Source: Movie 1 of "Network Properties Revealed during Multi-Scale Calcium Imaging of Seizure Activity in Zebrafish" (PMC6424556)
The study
The authors combine fast spinning-disk confocal calcium imaging with local field potential recording in 5–6 day-old zebrafish larvae, untreated or exposed to the convulsants PTZ or 4-AP, to study network activity across the brain and in single neurons.

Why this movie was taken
It is the untreated whole-brain control. A neurod1:GCaMP6f larva in the nacre background, awake, paralysed with pancuronium and embedded in agarose, is bathed in embryo medium without convulsant. Single greyscale panel, 5× objective; neuronal GCaMP6f gets brighter when calcium rises, but resting brightness also depends on expression level. The imaging plane was set to include forebrain, optic tectum, cerebellum and hindbrain; none is labelled here. Acquired at 20–30 frames per second, played at 5× speed; no clock or scale bar visible.

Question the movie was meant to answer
What calcium activity, if any, occurs across the brain of a larva without convulsant, and where and when?

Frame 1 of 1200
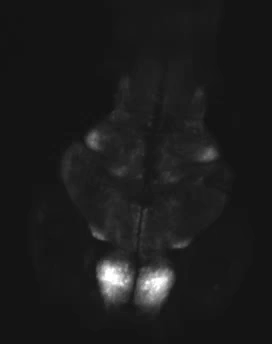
We are looking down on the brain of a larval zebrafish, in which neurod1-expressing neurons carry GCaMP6f. When these neurons fire, calcium enters through voltage-gated channels and glutamate receptors, and the indicator brightens, then fades over hundreds of milliseconds as calcium is cleared. Excitation spreads through recurrent connections and long tracts, while GABAergic inhibition normally keeps it local and brief. By shape, the paired forebrain lobes lie at the anterior end, followed by the two broad halves of the optic tectum, the cerebellum, and the hindbrain tapering toward the spinal cord. Pancuronium blocks the neuromuscular junction, so central activity can continue without muscle contraction. The recording asks how much activity this circuit produces without a convulsant, giving a baseline for seizures.

At this moment the forebrain lobes far outshine everything else, the lateral ends of the cerebellum and the anterolateral tectal margins are moderately bright, and most of the tectum and hindbrain is dim. One frame cannot separate high calcium from dense expression. The forebrain signal is probably at least partly strong neurod1-driven expression, and the lateral cerebellar patches probably reflect granule-cell populations. No brain-wide elevation is evident, but only brightening and decay over later frames can show which regions are active.

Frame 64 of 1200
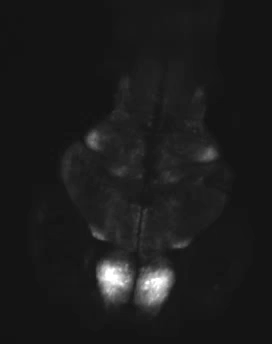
The larva's forebrain is already fluctuating: neurons in the anterior half of both lobes raise their calcium together late in this interval. In the brighter lobe, the one with the larger saturated core, the anterolateral part first dims by about a tenth, then climbs roughly 13% above that low between about frames 45 and 57, or 0.4 to 0.6 seconds if every acquired frame was kept. The other lobe's anterior half gains about 11% over the interval and peaks at the same time. A rise this small and quick fits many neurons adding a few spikes, or a modest loosely synchronised volley, rather than one strong population discharge.

The two lobes could share input or talk through commissures, but one overlap may be coincidence. Their posterior cores stay nearly level and are close to saturation, so they could hide a similar rise. Dense neurod1-driven expression therefore probably sets most of the forebrain's brightness, with ongoing activity on top. The cerebellum, tectum and hindbrain show no comparable change, although weak transients there could fall below what this file records.

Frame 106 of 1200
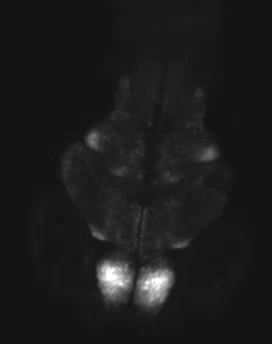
Neurons in both forebrain lobes become less active. The anterolateral part of the brighter lobe loses most, about 14% of its brightness above background, while its posterior core dims about 3 to 4% and its saturated area shrinks and breaks into patches. The other lobe follows more weakly, by about 5% in its anterior half and 3% in its core. If every acquired frame was kept, the fall takes about one and a half to two seconds, slower than the decay of a single GCaMP6f transient, so it fits many neurons gradually firing less while pumps and exchangers clear their calcium.

Bleaching should not spare the other lobe or run at such different rates within one lobe, so falling activity explains this better, though a small focus shift could contribute. Dense expression probably still sets most of the forebrain's brightness. The two lobes now fall together after rising together, which makes a shared influence a little more likely. The cerebellum, tectum and hindbrain show no matching fall.

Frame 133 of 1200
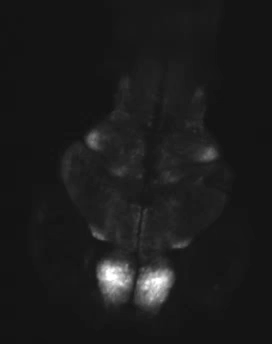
The forebrain is still winding down, but now only in part. Neurons in the anterolateral part of the brighter lobe keep losing signal, by about a further tenth, while that lobe's posterior core dips slightly and nearly regains its level, and the other lobe stays close to level in both its core and its anterior half. If every acquired frame was kept, this takes about one second, compatible with a local group firing less and clearing its calcium.

The decline is confined to one part of one lobe, which gives little support to bleaching and shows that the lobes, although they moved together before, can also differ locally. The tectum, cerebellum and hindbrain remain unchanged, so nothing has recruited the wider network.

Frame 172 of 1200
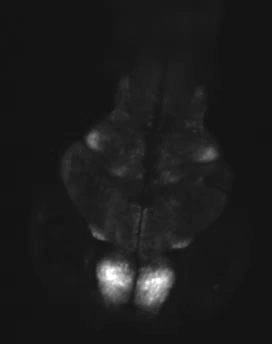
Neurons in the hindbrain and lateral cerebellum become briefly more active, the first clear change outside the forebrain. Between about frames 131 and 149, tissue beside the hindbrain midline, on the brighter lobe's side, gains roughly 8% of its brightness above background, and the lateral cerebellar patch on that side gains about 4%. The opposite side hardly changes. If every acquired frame was kept, the rise takes less than a second, and both places are still raised when the interval ends, so repeated or staggered firing fits better than one transient.

In other paralysed larvae, hindbrain and cerebellar neurons carry signals tied to fictive swimming (PMC3674334), so this may be a weak motor command that pancuronium keeps from moving the tail. No motor nerve is recorded, so that is a guess. The rise picks out particular structures, unlike a change in illumination or focus.

The brighter lobe's anterolateral part rises about 12% at nearly the same time, then falls back, while the other lobe's core dims by 3 to 4%. The tectum stays level. Activity has thus appeared in more than one region, but weakly and without brain-wide synchrony.

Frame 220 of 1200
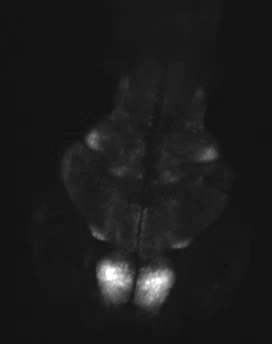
The posterior cores of both forebrain lobes become slightly more active together. Each brightens by about 2 to 3%, in the brighter lobe mostly in the second half of the interval, where separate bright patches merge again before easing a little. The anterior parts do the opposite: they dim by about 6% in the brighter lobe and 3% in the other, so different groups within each lobe are changing in opposite directions. If every acquired frame was kept, the interval lasts about two seconds, and such slow, partial changes fit many neurons adjusting their firing without one shared burst. Bleaching cannot explain a recovery.

Meanwhile the hindbrain and lateral cerebellar activity fades. The cerebellar patch is back near its earlier level by about frame 209, roughly two seconds after its peak began, while the hindbrain remains slightly raised. Firing there has probably stopped or thinned out, leaving calcium to be cleared. The tectum stays level, so neither change has spread widely.

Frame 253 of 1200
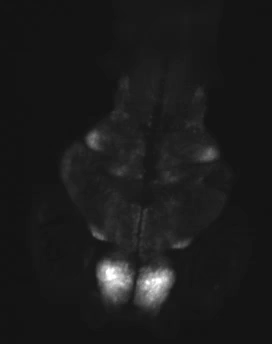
The slight recovery in both forebrain cores reverses. The posterior core of the brighter lobe loses about 4% of its brightness above background, as its near-saturated area shrinks and separates into patches, and the other lobe's core loses about 2%. Their anterior parts change little overall. This probably reflects a small drop in firing among the same groups that had just risen, with calcium settling back toward rest. If every acquired frame was kept, it takes one to two seconds.

A small spot near the midline in the other lobe looks clearer late in the interval. A few neurons firing more could produce it, but fine texture changes abruptly across the whole brain at the end, when the image is re-encoded, so such detail is unreliable there.

The two lobes have now risen and fallen together, which again suggests shared input or commissural coupling. The cerebellum, tectum and hindbrain show no new rise, so the forebrain increase was not the start of a spreading event.

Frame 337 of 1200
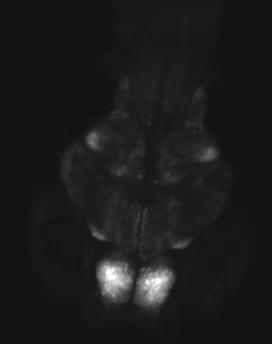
Neurons in the anterior halves of both forebrain lobes become more active together, the clearest forebrain rise so far. In the brighter lobe the anterolateral part gains about 30% of its brightness above background, mostly between about frames 281 and 323, and small bright spots emerge there and near the anterior end. The other lobe's anterior half gains about 13% and peaks at almost the same time, near frame 341. If every acquired frame was kept, the rise takes roughly one and a half to two seconds, too gradual for one shared burst. It fits small groups of neurons firing repeatedly or joining one after another, keeping calcium entry ahead of clearance.

A focus change could sharpen such spots, but the posterior cores stay level and do not sharpen in step, so activity is more likely. The matched timing in both lobes points to shared input or commissural coupling rather than one isolated group, though the movie shows no pathway. The tectum, cerebellum and hindbrain do not follow. Inhibition and limited coupling are probably containing the rise, as expected without convulsant.

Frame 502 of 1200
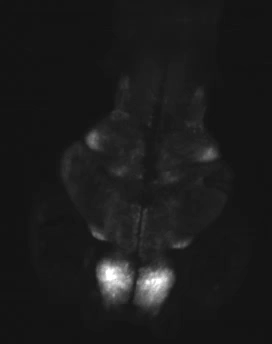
The anterior neurons of both forebrain lobes return toward rest. In the other lobe the fall is quick, about a second if every acquired frame was kept, followed by a smaller second rise around frame 419. In the brighter lobe it is slower: several small spots persist through the first half of the interval, then most fade, leaving one distinct spot near the anterior end. The interval lasts about five and a half to eight seconds, so repeated or staggered firing remains the better explanation for the long-lasting spots, now giving way to calcium clearance. The lone spot may be a few cells still active, or simply strongly expressing.

While the anterior parts quiet, both posterior cores slowly brighten by about 4 to 5%, peaking between about frames 470 and 500. Different groups within each lobe therefore change in opposite directions, but the two lobes match each other, which bleaching cannot explain.

One lateral cerebellar patch brightens by about 4% around frames 437 to 449 and falls back, too small and isolated to call a definite event. The tectum and hindbrain show no clear rise.

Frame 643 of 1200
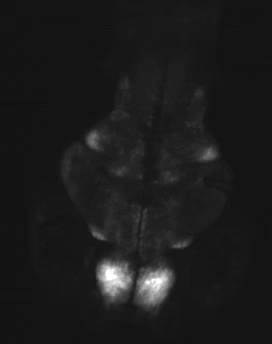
Activity shifts between small groups within both forebrain lobes. In the brighter lobe the lone anterior spot loses some contrast between about frames 540 and 600, then is hard to see as its surroundings brighten, so it may mark cells that quieted or simply cells with steady strong expression. Around frames 540 to 580 the same lobe's midline-facing side brightens by about 6% and stays raised. A little later, near frame 600, a narrow bright patch appears along the midline-facing edge of the other lobe. At the end, from about frame 620, the anterior parts of both lobes rise together, by about 16% in the brighter lobe and 6% in the other. If every acquired frame was kept, that last rise takes about a second, and gains like these fit more asynchronous firing rather than bleaching or one shared burst.

The lateral cerebellar patch on the brighter lobe's side gains about 4% around frames 525 to 555 and returns, perhaps brief granule-cell activity, though it is a small signal. The tectum and hindbrain stay level, so nothing spreads across the brain.

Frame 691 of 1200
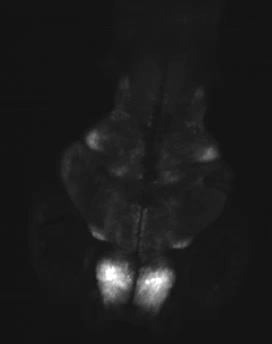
Neurons in the anterolateral part of the brighter forebrain lobe become more active, continuing the rise that began just before. Their signal gains about 14% of its brightness above background, peaking near frame 683. Early in this rise, a few neurons at the same lobe's midline-facing edge also light up: small bright spots appear by about frame 665 and remain visible, softening and clearing, to the end. Their start takes well under a second if every acquired frame was kept, so a small group may be firing together more closely than in the gradual rises, and persistence for roughly a second suggests repeated firing.

The gain is not uniform. The spot near the anterior end of this lobe fades, tissue on the midline-facing side of its anterior half dims by a few per cent, and the other lobe's anterior half drifts down slightly, while both posterior cores gain 2 to 3%. Neighbouring groups are thus changing in different directions, which a brightness or focus change would not do.

The tectum and hindbrain do not respond, and the cerebellum changes by no more than a per cent or two, so this activity has not recruited the wider network.

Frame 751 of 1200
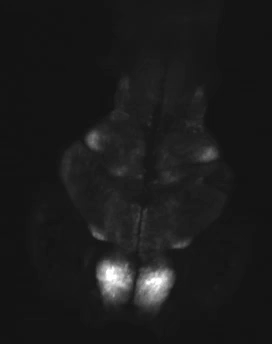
The anterolateral neurons of the brighter forebrain lobe quiet sharply, then start to fire again. Their signal loses nearly a fifth of its brightness above background between about frames 691 and 715, roughly a second if every acquired frame was kept, which fits firing that largely stops while calcium is cleared. The other lobe's anterior half falls at the same time by 4 to 5%. The spots at the brighter lobe's midline-facing edge soften over the same period and do not return clearly, so that small group probably quiets too.

From about frame 739 the trend turns: the anterolateral part, the spot near the anterior end and, more weakly, the other lobe's anterior half all begin to brighten. Texture across the brain changes abruptly at frame 751, when the image is re-encoded, but the new rise starts before that, so it probably reflects firing.

Both posterior cores stay high throughout, the other lobe's gaining about 2 to 3% by frame 709. The cerebellum, tectum and hindbrain show no clear transient, so the activity again stays in the forebrain.

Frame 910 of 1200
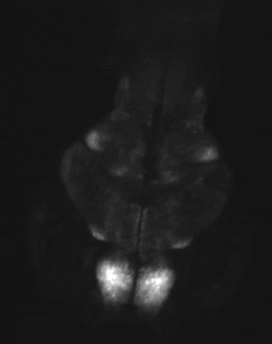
Neurons in the anterior parts of both forebrain lobes fire in two successive runs. In the brighter lobe the anterolateral part peaks near frame 763, loses more than a fifth of its brightness above background by about frame 813, peaks again near frame 861 and falls once more. The other lobe's anterior half rises and falls by 6 to 8% at nearly the same frames. If every acquired frame was kept, the peaks are about three and a half to five seconds apart and each rise or fall takes one to two seconds. That fits groups of neurons firing together loosely and then quieting while calcium is cleared.

The matched timing in the two lobes favours shared input or commissural coupling over independent local groups. Small spots accompany the runs: one near the brighter lobe's anterior end strengthens during the first and weakens later, and one near the other lobe's anterior, midline-facing edge appears during the second.

Both posterior cores meanwhile dim by about 5 to 6%, the brighter one partly recovering after about frame 880. The tectum and hindbrain show no clear transient, so the activity stays local to the forebrain, as expected if inhibition is intact.

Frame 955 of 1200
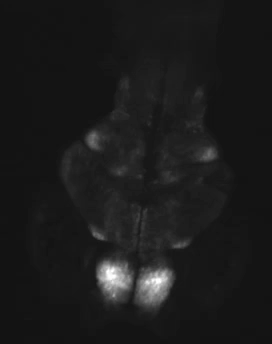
The forebrain fires briefly once more, then quiets in both lobes. The anterior parts brighten slightly to a shared peak near frame 923, and the spot near the brighter lobe's anterior end becomes distinct at that moment. Over the rest of the interval the brighter lobe's anterolateral part loses about 17% of its brightness above background and the other lobe's anterior half about 6%. Both posterior cores follow late, dimming by about 2 to 3%. If every acquired frame was kept, the decline takes a little over a second, consistent with falling firing and calcium clearance in many neurons.

The spot stays distinct to the end, longer than one GCaMP6f transient, although it weakens from its peak and the dimmer tissue around it adds to its contrast. Repeated firing is possible, and steadily strong expression could contribute.

The cerebellum, tectum and hindbrain show no transient, so the persistent local signal recruits no wider network.

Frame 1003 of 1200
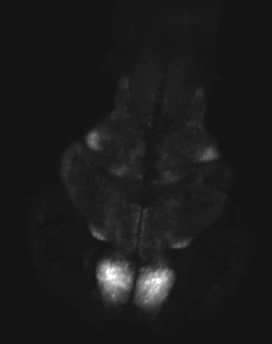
Both forebrain lobes keep quieting and reach their lowest signal so far. The brighter lobe's anterolateral part loses a further 13% or so of its brightness above background, the other lobe's anterior half about 3 to 4%, and both posterior cores about 2%. The fall is gradual across the interval, one and a half to two and a half seconds if every acquired frame was kept, and is nearly complete before the abrupt change in fine texture at frame 1001. It therefore fits fewer neurons firing, not an effect of image encoding.

The lateral cerebellar patch on the other lobe's side dims by about 5% over the same time, while the opposite patch and the tectal margins hold much closer to level. A drop in illumination would lower them all in proportion, so lower activity in these regions is more likely, though a slight tilt or focus change is possible.

Small spots persist. The one near the brighter lobe's anterior end weakens, while the one near the other lobe's anterior, midline-facing edge strengthens again from about frame 985, so they follow their own course against the shared decline. The tectum and hindbrain show no transient.

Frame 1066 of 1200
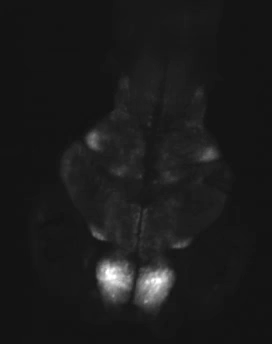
Hindbrain neurons become active on both sides, and the lateral cerebellum on the brighter lobe's side joins them. From about frame 1017 to 1029, tissue beside the hindbrain midline on that side gains roughly 16% of its brightness above background, the opposite side gains about 8% a few frames later, and the most responsive part of the cerebellar patch gains about 7%. If every acquired frame was kept, the rise takes about half a second, and it stays raised to the end, so repeated firing fits better than one transient. The same places rose more weakly near frame 140, which suggests a recurring circuit event. It may accompany a fictive swim command, as hindbrain and cerebellar activity does in other paralysed larvae (PMC3674334), but no motor output is recorded here.

The forebrain is at its lowest when this starts. From about frame 1031 its posterior cores begin to recover, by 4 to 5% in the brighter lobe and 2% in the other. The spot near the other lobe's anterior, midline-facing edge keeps strengthening, while the one near the brighter lobe's anterior end slowly weakens, so these small groups are not firing in step. The tectum shows no matching transient.

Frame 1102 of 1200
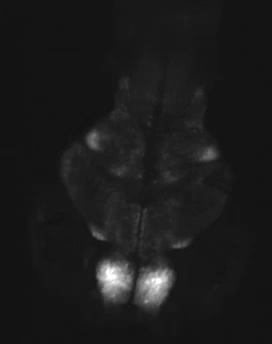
Neurons in both forebrain lobes become more active. In the brighter lobe the anterolateral part gains about a third of its brightness above background between about frames 1074 and 1102, roughly one to one and a half seconds if every acquired frame was kept. The other lobe's anterior half gains about 10%, mostly after frame 1090, and both posterior cores gain about 3%. A rise this gradual fits many cells firing more, one after another, better than a single synchronous burst. A new spot also begins to appear at the other lobe's anterolateral edge.

Both lateral cerebellar patches brighten in the same interval, by a few per cent, and the hindbrain is still raised from its earlier onset. Forebrain, cerebellum and hindbrain are thus above their recent level together, perhaps through shared arousal or motor-related input, although the hindbrain led by more than a second and chance overlap cannot be excluded. The steady tectal margins argue against brighter illumination.

The spots near the anterior midline of the other lobe and near the anterior end of the brighter lobe remain visible; the second loses contrast largely because its surroundings brighten. The tectum stays level, so this is not a brain-wide event.

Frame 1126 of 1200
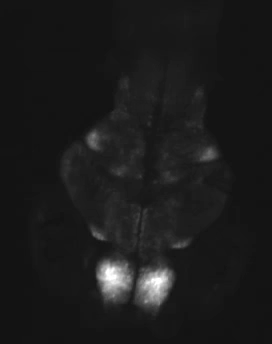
The forebrain rise continues, now led by the other lobe. Its posterior core and its anterior half each gain about 5% of their brightness above background over the interval, about one second if every acquired frame was kept. The brighter lobe's core joins in the last third with 2 to 3%, while its anterolateral part pauses, easing slightly. The gain is gradual and patchy, so it fits more cells firing asynchronously, with calcium entry slightly exceeding clearance.

The spot at the other lobe's anterolateral edge grows more distinct, probably one or a few cells firing repeatedly, while the spot near its anterior midline softens against brighter surroundings. The brighter lobe's later gain keeps the two lobes rising together overall, though with different parts leading, so shared drive remains plausible but unproved.

The hindbrain continues to fade slowly and the lateral cerebellar patch on the brighter lobe's side eases back, while the opposite patch holds level. Illumination therefore cannot explain the forebrain gain. The tectum shows no transient.

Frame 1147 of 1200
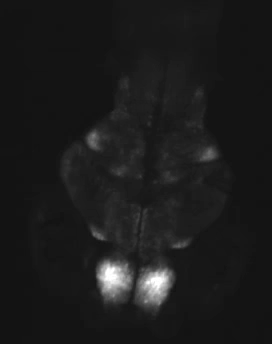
Neurons in both forebrain lobes raise their activity together, bringing the lobes back to about the brightness they had at the start of the recording. The posterior cores gain about 4% in the brighter lobe and 6% in the other, gently at first and then faster in the last third to half of the interval, as the cores expand and the patches within them merge. The brighter lobe's anterolateral part gains about 8%, the other lobe's anterior half less. If every acquired frame was kept, the faster phase takes about a third to half a second. This fits many cells firing more, adding calcium faster than it is cleared, though a loosely synchronised burst is also possible. Near-saturation in the cores may hide part of the rise.

Shared input or commissural coupling is a plausible cause, but is not shown. A slight focus change could smooth the patches, while the steady lateral cerebellar patches and tectal margins argue against brighter illumination. Recovery to the starting level also means that bleaching has taken little from the forebrain.

The tectum shows no transient and the hindbrain goes on fading, so the increase has not spread beyond the forebrain.

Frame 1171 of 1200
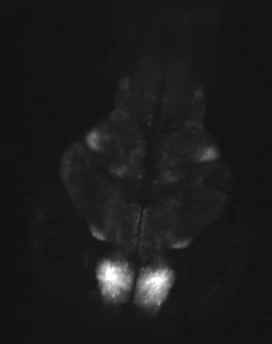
The two-sided forebrain rise peaks near frame 1151 and then subsides in both lobes. The posterior cores each lose about 4% of their brightness above background, the brighter lobe's anterolateral part about 10%, and the other lobe's anterior half about 6%. If every acquired frame was kept, the fall takes less than a second, about the time expected when firing drops and calcium is cleared. Saturation could hide part of the change in the cores.

Against this decline, one or a few cells near the brighter lobe's anterior end stand out again from about frame 1159, and the spot at the other lobe's anterolateral edge strengthens further. Both persist to the end, fitting brief or repeated local firing. Dimmer surroundings and a slight gain in sharpness could add to their contrast. The other lobe's midline-facing spot softens at the same time, so the spots do not rise together.

The hindbrain keeps fading slowly and the tectum and cerebellum show no rise: the two-sided increase has not grown into a spreading event.

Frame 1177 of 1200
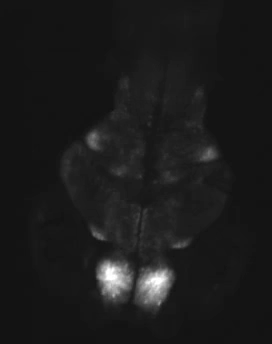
The forebrain goes on quieting slightly, and no new group of neurons is recruited. Both posterior cores lose a further 1 to 2% and the brighter lobe's anterolateral part about 4%, continuing the decline from the two-sided rise. If every acquired frame was kept, this interval lasts only 0.2 to 0.3 seconds, less than a GCaMP6f transient needs to decay fully, so this is probably calcium from earlier firing still being cleared.

The spot near the brighter lobe's anterior end and the one at the other lobe's anterolateral edge hold their contrast. Over so short a time, calcium left from earlier firing or strong expression could sustain them without new spikes. The tectum, cerebellum and hindbrain show no rise, so the two-sided forebrain rise still shows no delayed spread into the wider network.

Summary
In this larva, neurod1-expressing neurons report firing through GCaMP6f: calcium enters with spikes, then is cleared. Recurrent excitation can spread activity, while GABAergic inhibition, known from other work, normally keeps it brief and local. The 1200 frames span about 40–60 s if every acquired frame was kept.

The forebrain lobes were brightest throughout, probably largely through dense expression, and fluctuated most. Both lobes moved together: high at first, falling until about frame 300, partly recovering by about 700, lowest near 1020, then rising to a peak near 1150 that regained the starting level. On top of this, the anterior parts of both lobes rose and fell in step, with shared peaks near frames 60, 341, 765, 862 and 923, strongest in the lobe with the larger bright core. Small spots came and went on their own schedule.

Outside the forebrain, the hindbrain and one lateral cerebellar patch rose twice, weakly near frames 131–149 and more strongly near 1017–1029, each time fading over seconds. The tectum showed no clear transient.

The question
The movie mostly answers it. Without convulsant, weak activity occurs in the forebrain throughout and in the hindbrain and lateral cerebellum twice. The forebrain changes reach up to about a third of local brightness (anterior part, 279–341 and 1074–1102) but only a few per cent in the cores. The hindbrain event at 1017 reached about 16%. Nothing became brain-wide. In the companion 4-AP recording the cerebellum and hindbrain swing by 30–60% again and again, and in the PTZ recording they rise several-fold, so this larva behaves like a control. The paper's next file is the 4-AP movie, which supports this one being Movie 1.

Saturated cores, averaging over many cells and possible focus drift leave small events uncertain. The dim regions are rarely refreshed in this file, so weak tectal activity could be missed and onset times there are rough. Without the field potential, spiking is inferred.

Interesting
First, the two forebrain lobes fluctuated together (correlation about 0.9 for whole lobes and 0.75 for the anterior parts, well above chance for such slow signals). Commissural coupling or shared modulatory input could cause it; zebrafish olfactory bulbs, for example, receive direct projections from the opposite side (PMC7192517). Confidence in the shared timing is fairly high, in its cause low, since scattered light or slight focus drift could contribute. Cutting the anterior commissure and adding a calcium-insensitive reference dye would test it.

Second, the hindbrain and a lateral cerebellar patch rose together twice in the same places (131–149, 1017–1029). This may be motor-related activity, as seen during fictive swimming (PMC3674334), unseen here because of pancuronium. Confidence that the event is real is moderate to high, in its meaning low. Motor nerve recording would test it.

Third, small spots near the anterior ends of both lobes appeared or strengthened without rising together (about 840–1066, 1159–1177). They may be single cells or small groups in the anterior pallium or olfactory bulb. Confidence is low to moderate, since strong expression could contribute. Cellular-resolution imaging with a nuclear marker, with and without odour or TTX, would test this.

